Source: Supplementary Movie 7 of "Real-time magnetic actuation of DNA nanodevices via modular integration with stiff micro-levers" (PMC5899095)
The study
The authors build devices from folded DNA (DNA origami), join them to stiff micrometre-long DNA lever arms carrying a magnetic bead, and test how they respond to external magnetic fields. There are no cells; everything is in buffer in a flow channel on a glass coverslip.

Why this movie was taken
It tests the rotor assembly at a higher field rotation frequency than the 1 Hz used in the other single-rotor movies. A DNA platform is fixed to the coverslip; a rotor arm is joined to it by a flexible single-stranded DNA pivot and extended by lever arms. The levers carry Alexa 488 (shown in cyan); a 1 µm superparamagnetic bead is attached at one end and has no stated fluorescent label. An in-plane 40 Oe magnetic field rotates at 2 Hz. Imaging is TIRF, which favours fluorescence close to the glass. Single panel; scale bar 1 µm. Frame interval is not stated and no clock is printed. The frames do not label the pivot, platform or bead.

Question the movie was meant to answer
How does the labelled rotor assembly move while the applied field rotates at 2 Hz?

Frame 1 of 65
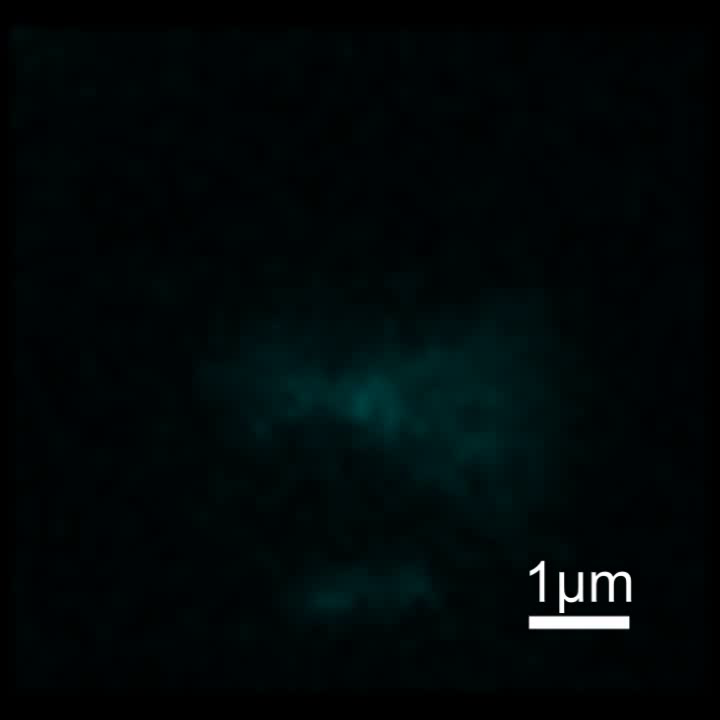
The system is a DNA machine with no cells. An origami platform is fixed to the glass, and a rotor arm swivels on it through a single-stranded DNA pivot, flexible because unpaired DNA bends and twists easily. Stiff lever arms extend the rotor to a 1 µm superparamagnetic bead. The in-plane field should turn the bead because beads like this usually have a slightly preferred magnetic axis, and the levers should carry that torque to the pivot. Viscous drag rises with speed, so doubling the rate from 1 to 2 Hz tests whether the assembly still turns once per field cycle, lags, or slips out of step.

At the start, Alexa 488 on the levers gives a faint band roughly 3.5 µm long, so the assembly probably lies near the glass, where TIRF excites it. The band is narrow on one side of a brighter centre and fans out on the other. The centre may be the pivot region or simply where levers overlap; the fan may be a lever sweeping or fluctuating during the exposure, several levers, or glow around the bead. A separate patch about 2 µm away could be another lever or surface-bound DNA. One frame cannot show rotation, its direction or the bead's position.

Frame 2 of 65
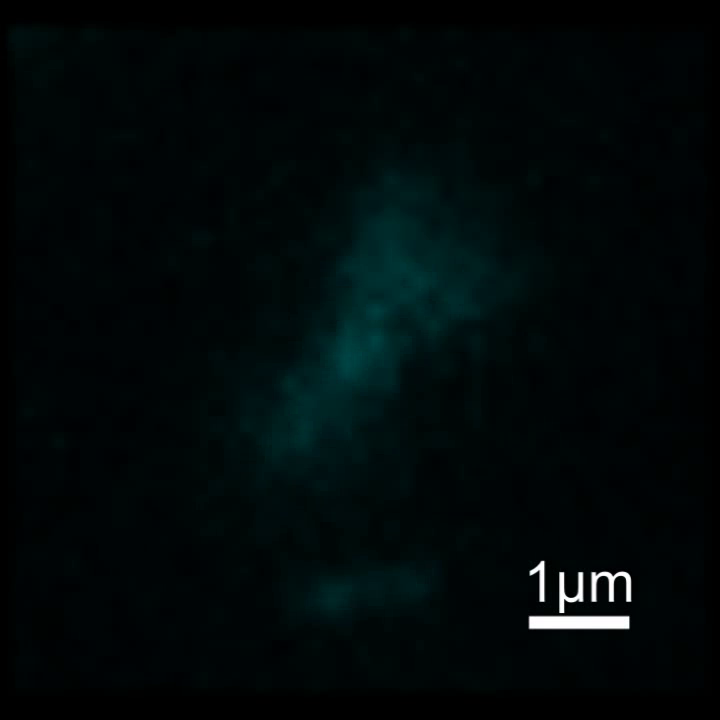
The rotor has swung to a new orientation, with both sides moving together. Its labelled axis turned by roughly 70°, counterclockwise if it took the shortest route; the fan-shaped end rose by about 80° as the narrow end dropped by about 55°, so a slight bend between the two sides straightened. That is what stiff levers turning about a tether should do, probably driven by torque from the bead. The separate patch stayed put, so stage drift cannot explain the motion, and that patch is probably DNA stuck to the glass.

The brightest spot shifted about 0.5 µm, and the two axes cross on its narrow-end side, so the spot I suggested might be the pivot more likely rides on the lever beside it. The fan kept its place on the longer side, making it part of the assembly: a longer arm blurs more widely during exposure, though glow near the bead could add to it. Lockstep with 2 Hz would need about 95 ms for this turn, but without the frame interval, extra turns or the opposite direction remain possible.

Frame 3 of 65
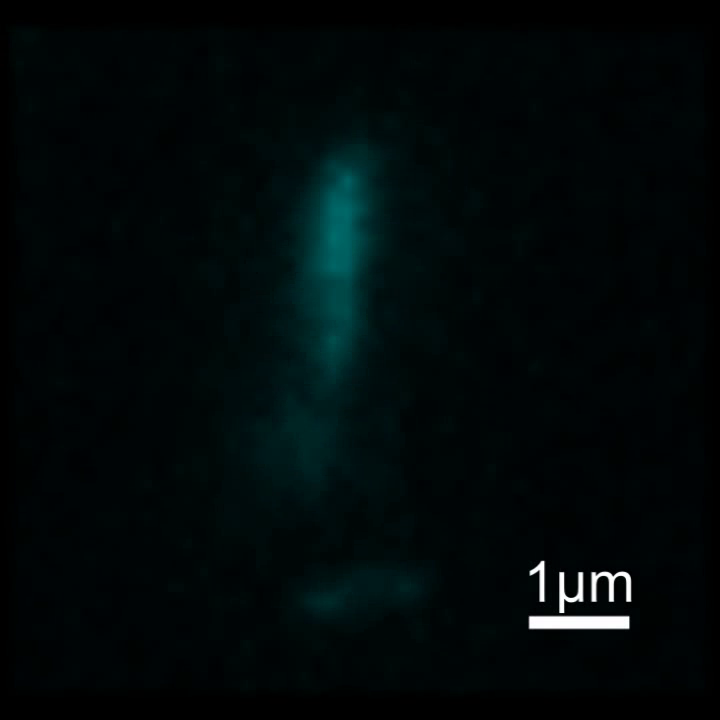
The rotor has moved on by a smaller step, and its longer arm probably slowed or paused during this exposure. The labelled axis turned about 30° by the shortest route, in the same counterclockwise sense as before, and the broad fan has become a narrow, brighter rod about 2 µm long lying just ahead of the fan's leading edge. That fits an arm that swept through the fan in the last exposure and then dwelt here, concentrating its Alexa 488 signal. Moving closer to the glass could also brighten it in TIRF. Glow fixed around the bead now looks an unlikely cause of the fan.

The brightest spot has jumped onto the long arm, so it is not a fixed landmark. The opposite side turned less and stays faint and diffuse; perhaps it is raised or fluctuating, possibly by the bead. Steps of about 70° then 30° suggest uneven rotation, from surface sticking, a barrier or magnetic lag, if frames are evenly spaced and no extra turns were missed.

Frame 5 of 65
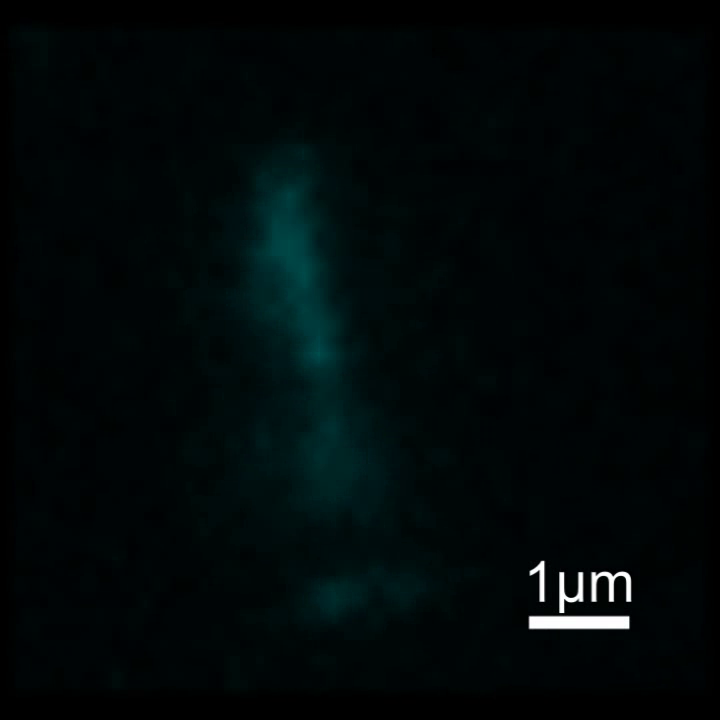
The rotor held still for one more frame, then moved on, so it is turning in a stop-and-go way. The bright arm stayed at nearly the same angle as a sharp rod, which supports the dwell I proposed, then swung about 15–20° further counterclockwise as the faint side moved the opposite way. That see-saw is what stiff levers turning about a tether should do, and it restores the coupling that looked weak last time. The inner end of the bright arm moved less than about 0.2 µm, making it the best candidate yet for the pivot region.

The arm is now dimmer and wider, probably because it moved during the exposure or tilted away from the glass. Lockstep with a steady 2 Hz field predicts equal steps if frames are evenly spaced. Brief surface sticking, an energy barrier at the platform or magnetic slippage could each cause the stall. A full turn between frames is still possible, but the sharp rod makes it less likely unless exposures are brief.

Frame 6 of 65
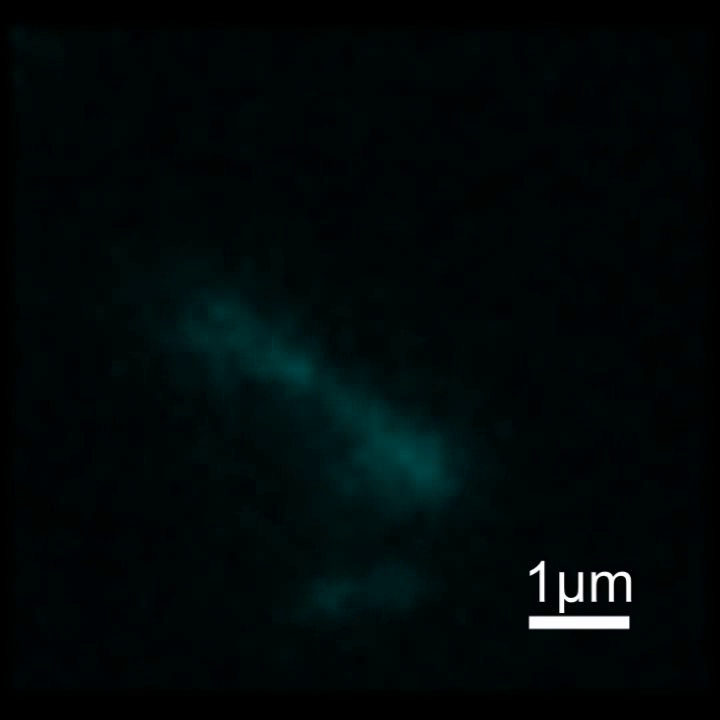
The rotor has sped up again after its stall, with both arms swinging together by about 45° counterclockwise if they took the shortest route. The steps so far, roughly 70°, 30°, near zero, 15–20° and 45°, suggest a rotor that slows and then recovers, as an energy barrier, brief sticking or magnetic lag could produce, though uneven frame timing or missed turns could mimic this. The old and new axes cross within about 0.3 µm of the bright inner spot, which strengthens that region as the likely pivot.

The arms have traded prominence: the formerly bright one has lost about 40% of its Alexa 488 signal and looks shorter, while its opposite has gained about a quarter. Blur alone would spread the dye signal without removing it, so the rotor is probably rocking on its flexible tether, raising one arm out of the TIRF field as the other drops toward the glass. Alternatively, the bright arm went about 135° clockwise, so length and brightness, which I used to tell the arms apart, are not secure labels.

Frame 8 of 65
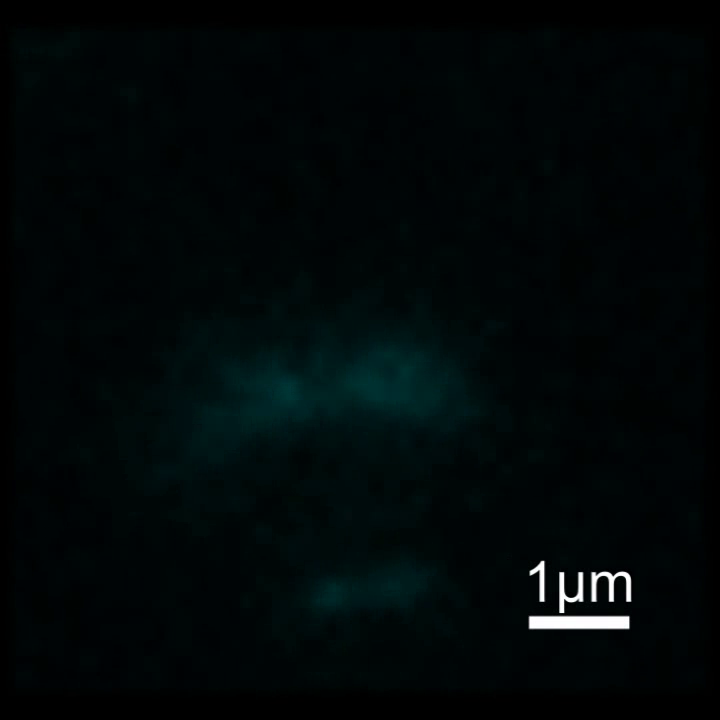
The rotor repeats its stop-and-go motion: its axis first crept only about 5–10° counterclockwise, then swung a further 35–40° in the same sense. In that second step both sides dimmed and the narrower arm smeared into a fan, as expected if the levers swept through a wide angle during the exposure and spread their Alexa 488 signal; tilting away from the glass could add to the dimming.

The dim gap between the two arms held its place within about 0.1–0.2 µm, so I now favour it over the bright spot beside it as the pivot region. It may be dim because the rotor and pivot there carry little dye.

By the shortest-route count, the axis has turned roughly half a circle since the start. Lockstep at 2 Hz would need about 250 ms for that. The two slow phases fall about 60° apart, so a single fixed barrier cannot explain both; several barriers, random sticking or magnetic slippage could.

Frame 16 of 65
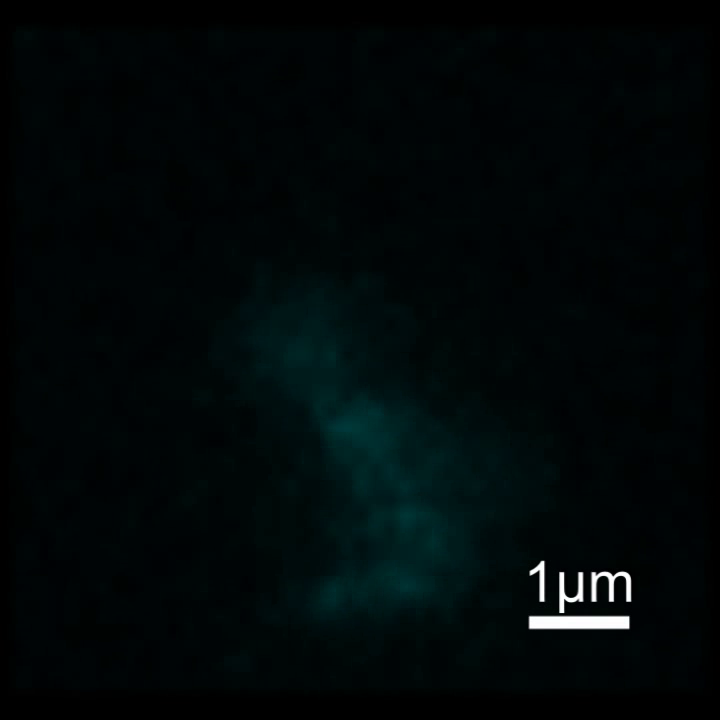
The rotor now turns by larger steps without a stall. Its labelled axis moved about 110° counterclockwise over the first two steps. Frame 11 exactly repeats frame 10, which is a recording artefact and not a pause. Two later steps are close to a quarter turn or beyond it, so the axis alone leaves their direction open. The longer arm, about 2.5 µm against 1.3 µm where both show clearly, points down, then to the upper right, and later down again, which fits counterclockwise motion throughout. On that reading it made about 1.3 turns in seven recorded steps, roughly 65° each against about 27° before. With even frame timing, both rates cannot match a steady 2 Hz field, unless earlier turns were missed; my half-circle count is therefore only a minimum.

The thin neck between the arms stayed within about 0.3 µm throughout, which strengthens it as the pivot. An arm reached the stationary DNA patch and later came away, so it was not permanently caught there. Midway, with the longer arm pointing up and then left, its signal was weak while the shorter arm's grew, so the rotor was probably rocking as well as turning. The arms often look bent relative to each other, perhaps through a flexible joint, tilt or motion during exposure.

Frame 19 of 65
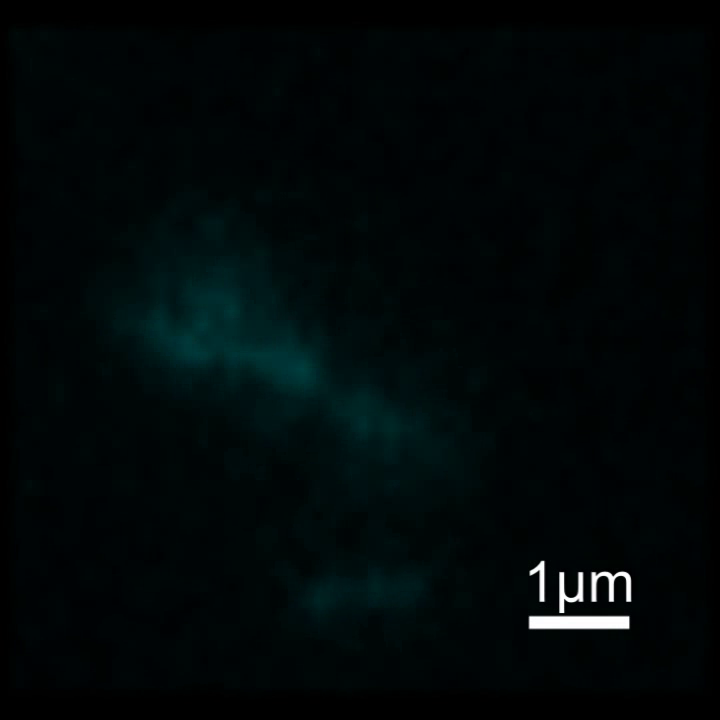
The rotor keeps turning, but at an uneven pace. Its labelled axis moved about 40–60° counterclockwise and then about 60–75° more. The change before these was near a quarter turn (about 80° clockwise or 100° counterclockwise), but the longer arm passed from the lower side to the upper right, so it too was probably counterclockwise. The rotor then covered about 210–220° in three steps, averaging 70°, close to the recent pace; lockstep at 2 Hz would need roughly 100 ms per frame.

The brighter arm now has a sharp edge with a diffuse fan on the side toward its previous orientation. It probably swept counterclockwise and then slowed at the sharp edge, though its two labelled levers could also be splayed. The opposite arm is fainter and looks shorter, perhaps because it tilts away from the glass.

The neck, where it can be seen, stayed within about 0.2 µm, supporting one tethered pivot. The arm again cleared the stationary DNA patch, so that patch does not lastingly block rotation.

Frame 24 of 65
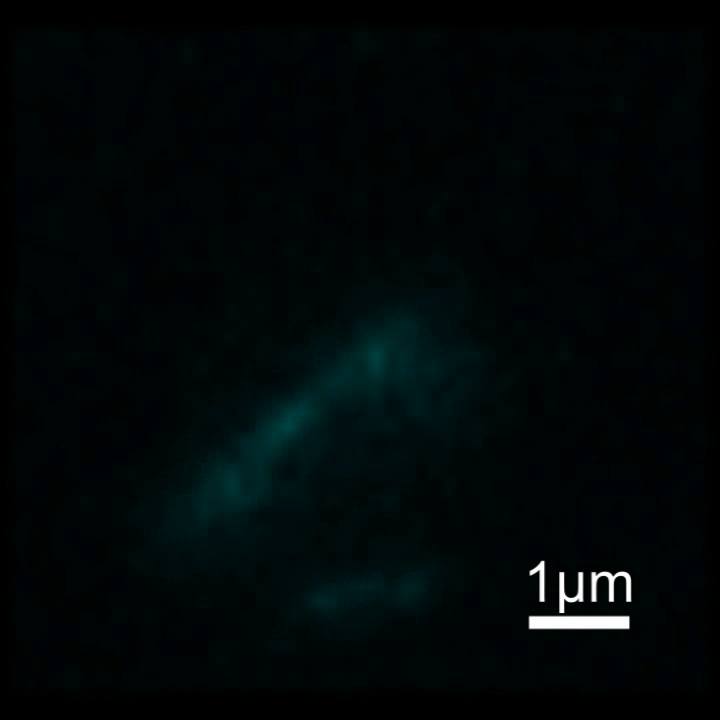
The rotor stalled and then resumed turning counterclockwise. It held its angle to within about 8° over two frame steps, with the brighter arm gathered into a compact, brighter rod. Frame 22 is an exact repeat of frame 21, so it does not lengthen the stall. This dwell supports my reading that the arm had swept in and slowed at the fan's sharp edge. Its axis then turned about 40° in a single step, smearing that arm, and about 25° more in the last step, when the arm sharpened again.

The rotor therefore gained about 70° in four recorded steps, roughly what it recently covered in one. If frames are even and no whole turns were missed, it cannot have followed a steady 2 Hz field throughout. Brief sticking, a barrier at the platform or magnetic slippage remain possible. The stationary DNA patch never visibly touched an arm.

The neck stayed within about 0.2 µm, as a tethered pivot should. The opposite arm's outer end stayed bent or fanned clockwise even during the stall, so steady sweeping alone cannot explain its spread; a flexible joint, splayed levers or local wobbling probably contributes.

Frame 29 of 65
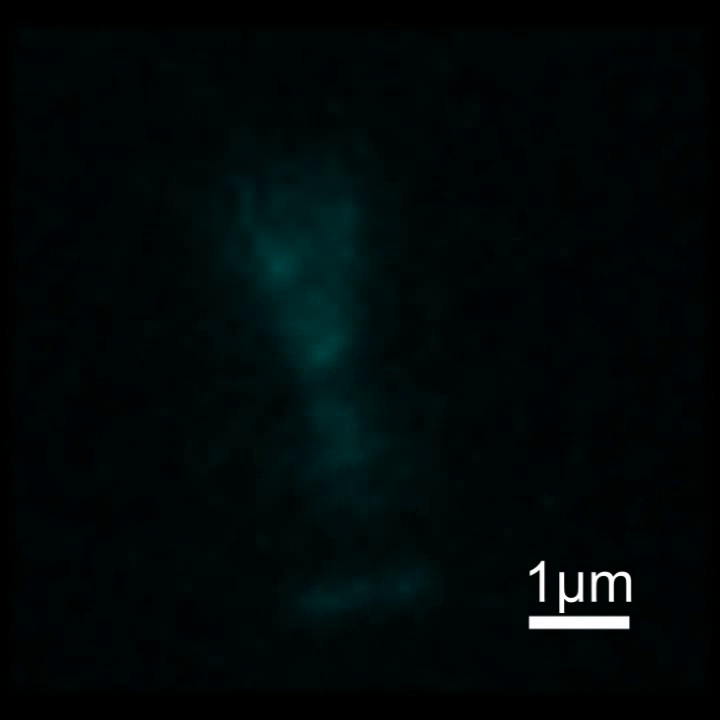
The rotor is turning again after its stall, with uneven steps: about 15–20°, 50°, 40°, 80° and 50°, all counterclockwise by the shortest route. Together they make roughly two-thirds of a turn in five steps, against about 70° in the previous four. With even frame timing and no missed turns, a rotor in lockstep with a steady field would not vary this much, so sticking, a barrier or magnetic slippage still fit.

The largest step is near the ambiguous quarter turn, but arm length supports its direction. A shorter arm of about 1.3 µm can be followed from the upper side round to the lower side, while the longer arm, over 2 µm, comes up opposite it. Partway, the longer arm lost about half its Alexa 488 signal while the shorter arm brightened, so it probably tilted away from the glass as the other came down; blur alone would not shift signal between the arms.

The upward-pointing arm is now a broad fan, probably from sweeping or splayed levers. The neck stayed within about 0.2 µm, so the tether held.

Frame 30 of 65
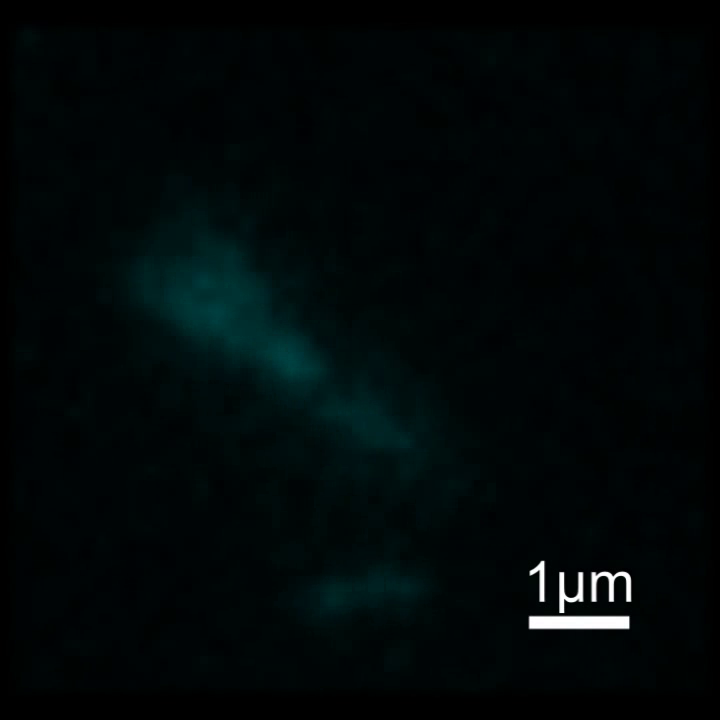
The rotor keeps turning, with both arms swinging together about 40° counterclockwise by the shortest route, moderate among its recent steps. The arms are nearly in line across the neck, which moved no more than about 0.1–0.2 µm, so torque is probably passing through stiff levers on a tether that still holds. The arm lengths remain distinct, about 2.2 µm and just over 1 µm, supporting my use of length to follow them.

The longer arm still fans over roughly 30°, but its Alexa 488 signal now gathers toward the leading edge, so it may have slowed late in the exposure. This fan begins about where the previous one ended. If the fans are sweeps, the camera recorded most of this movement, and an extra full turn is unlikely because it should have left a ring-like smear. Splayed levers carried round together could also explain two fans of similar width. Lockstep at 2 Hz would need about 55 ms for this step.

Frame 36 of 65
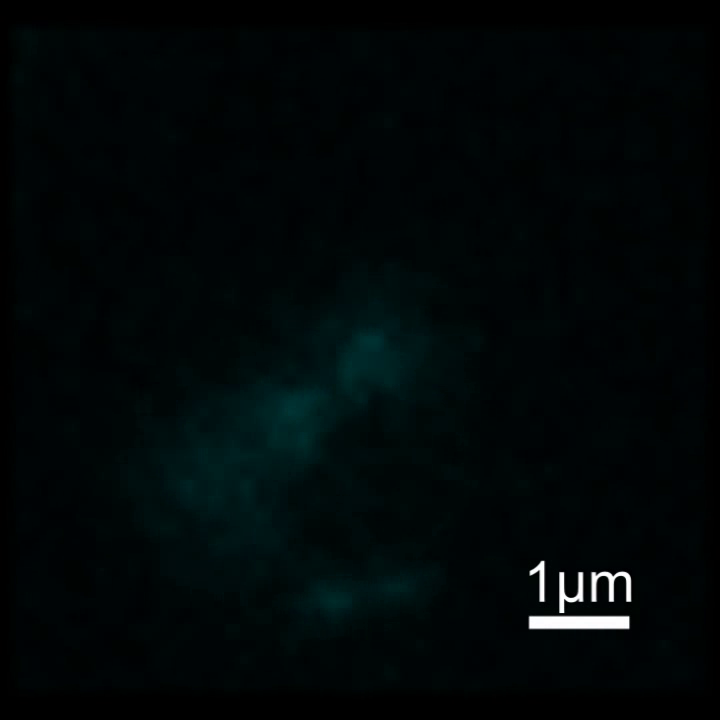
The rotor stalled again, crept, and then swung off quickly. It first held its angle to within 5–10° for about two frame steps, and both arms brightened, as expected if levers lying flat near the glass stopped smearing their Alexa 488 signal. This supports my reading that it was slowing at the end of the last exposure. Frame 33 exactly repeats frame 32, so the stall is shorter than it looks. The rotor then moved counterclockwise by about 10° in one step, about 10° more in the next, and 55–60° in the last, when the shorter arm dimmed and the longer one fanned out. Just before that swing the longer arm had shrunk to about half its length and lost most of its outer signal while the shorter arm stayed bright, so it had probably tilted away from the glass.

By the shortest-route count, this stall comes close to one full turn after the last one. That may favour a barrier or sticky spot at a fixed orientation over magnetic slippage, which need not recur at the same angle, but two stalls cannot settle it. The neck stayed within about 0.2 µm, so the tether still holds.

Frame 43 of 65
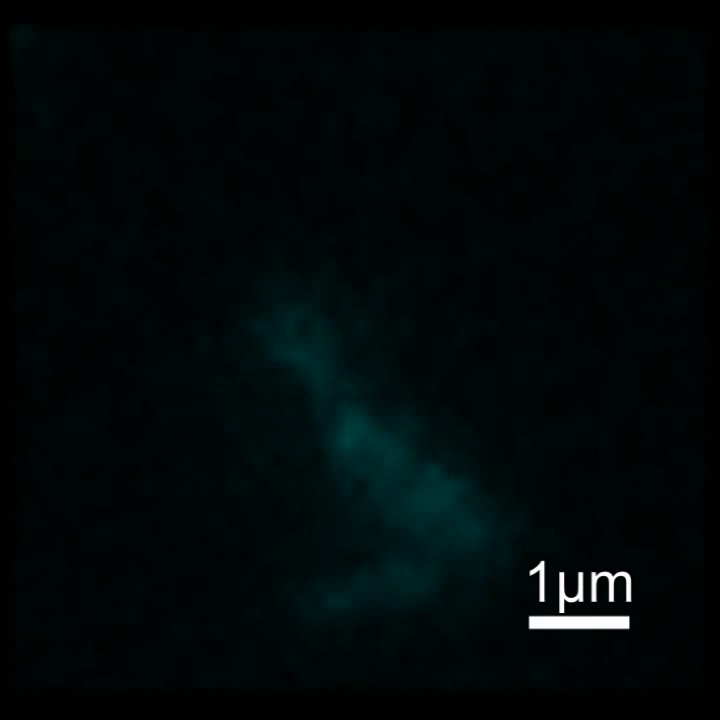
The rotor has left its stall and now turns fairly steadily, covering about 1.3 turns in seven steps if motion stays counterclockwise. Followed by its longer arm, it moves roughly 45–80° per step, averaging 65–70°, similar to its earlier fast stretch. This pace would match a steady 2 Hz field if frames are about 95 ms apart, so the rotor may follow the field between stalls, though the missing frame interval leaves this a guess. The longer arm's broad fans fit fast sweeping, and its fading partway round suggests blur or tilt.

The longer arm also passed the upper-left orientation of the last stall, covering about 140° in the two steps across it. I earlier favoured a fixed barrier there; this pass weakens that, leaving intermittent sticking, a barrier crossed only sometimes, or magnetic slippage. The arm swept over the stationary DNA patch without catching, and the neck stayed within about 0.2 µm, so the tether holds.

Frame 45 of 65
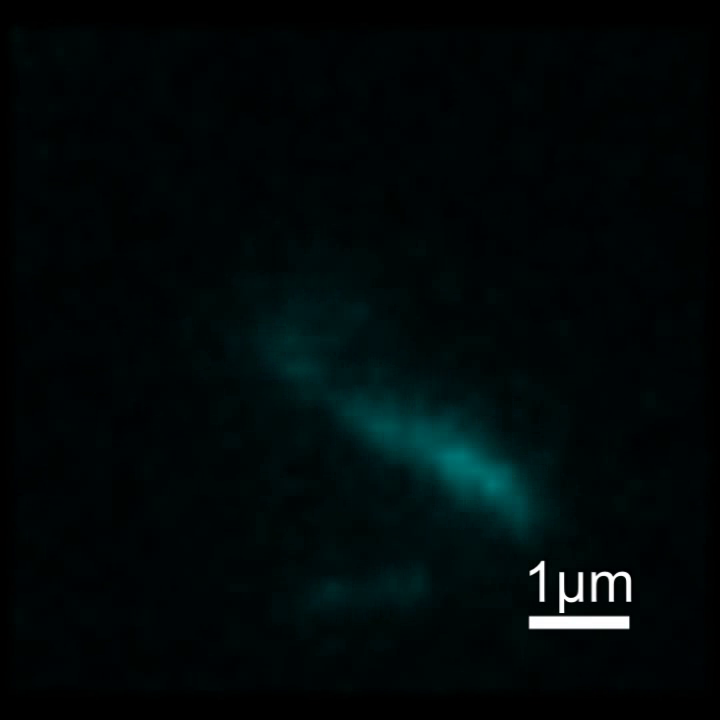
The rotor has slowed sharply, probably entering another stall. Frame 44 is an exact repeat of frame 43, so there is only one real step here, and in it the longer arm advanced about 20° counterclockwise, where the recent pace would have given roughly 65°. That arm also changed from a dim fan into a narrower, much brighter rod of similar length (about 2.5 µm), as expected if the levers dwelt here and stopped smearing their Alexa 488 signal; settling flatter near the glass could add to this. An unseen extra turn is possible but would require a sudden speed-up.

The longer arm now points roughly opposite to where it stalled last time. That further weakens my idea of one fixed barrier and leaves several barriers, chance sticking or magnetic slippage. The outermost tip bends slightly clockwise, perhaps because drag or a local contact holds it back on a flexible joint, while the short arm stays faint and spread. The neck moved little, so the tether holds, and the arm is now clear of the stationary DNA patch, so that patch is unlikely to be holding it.

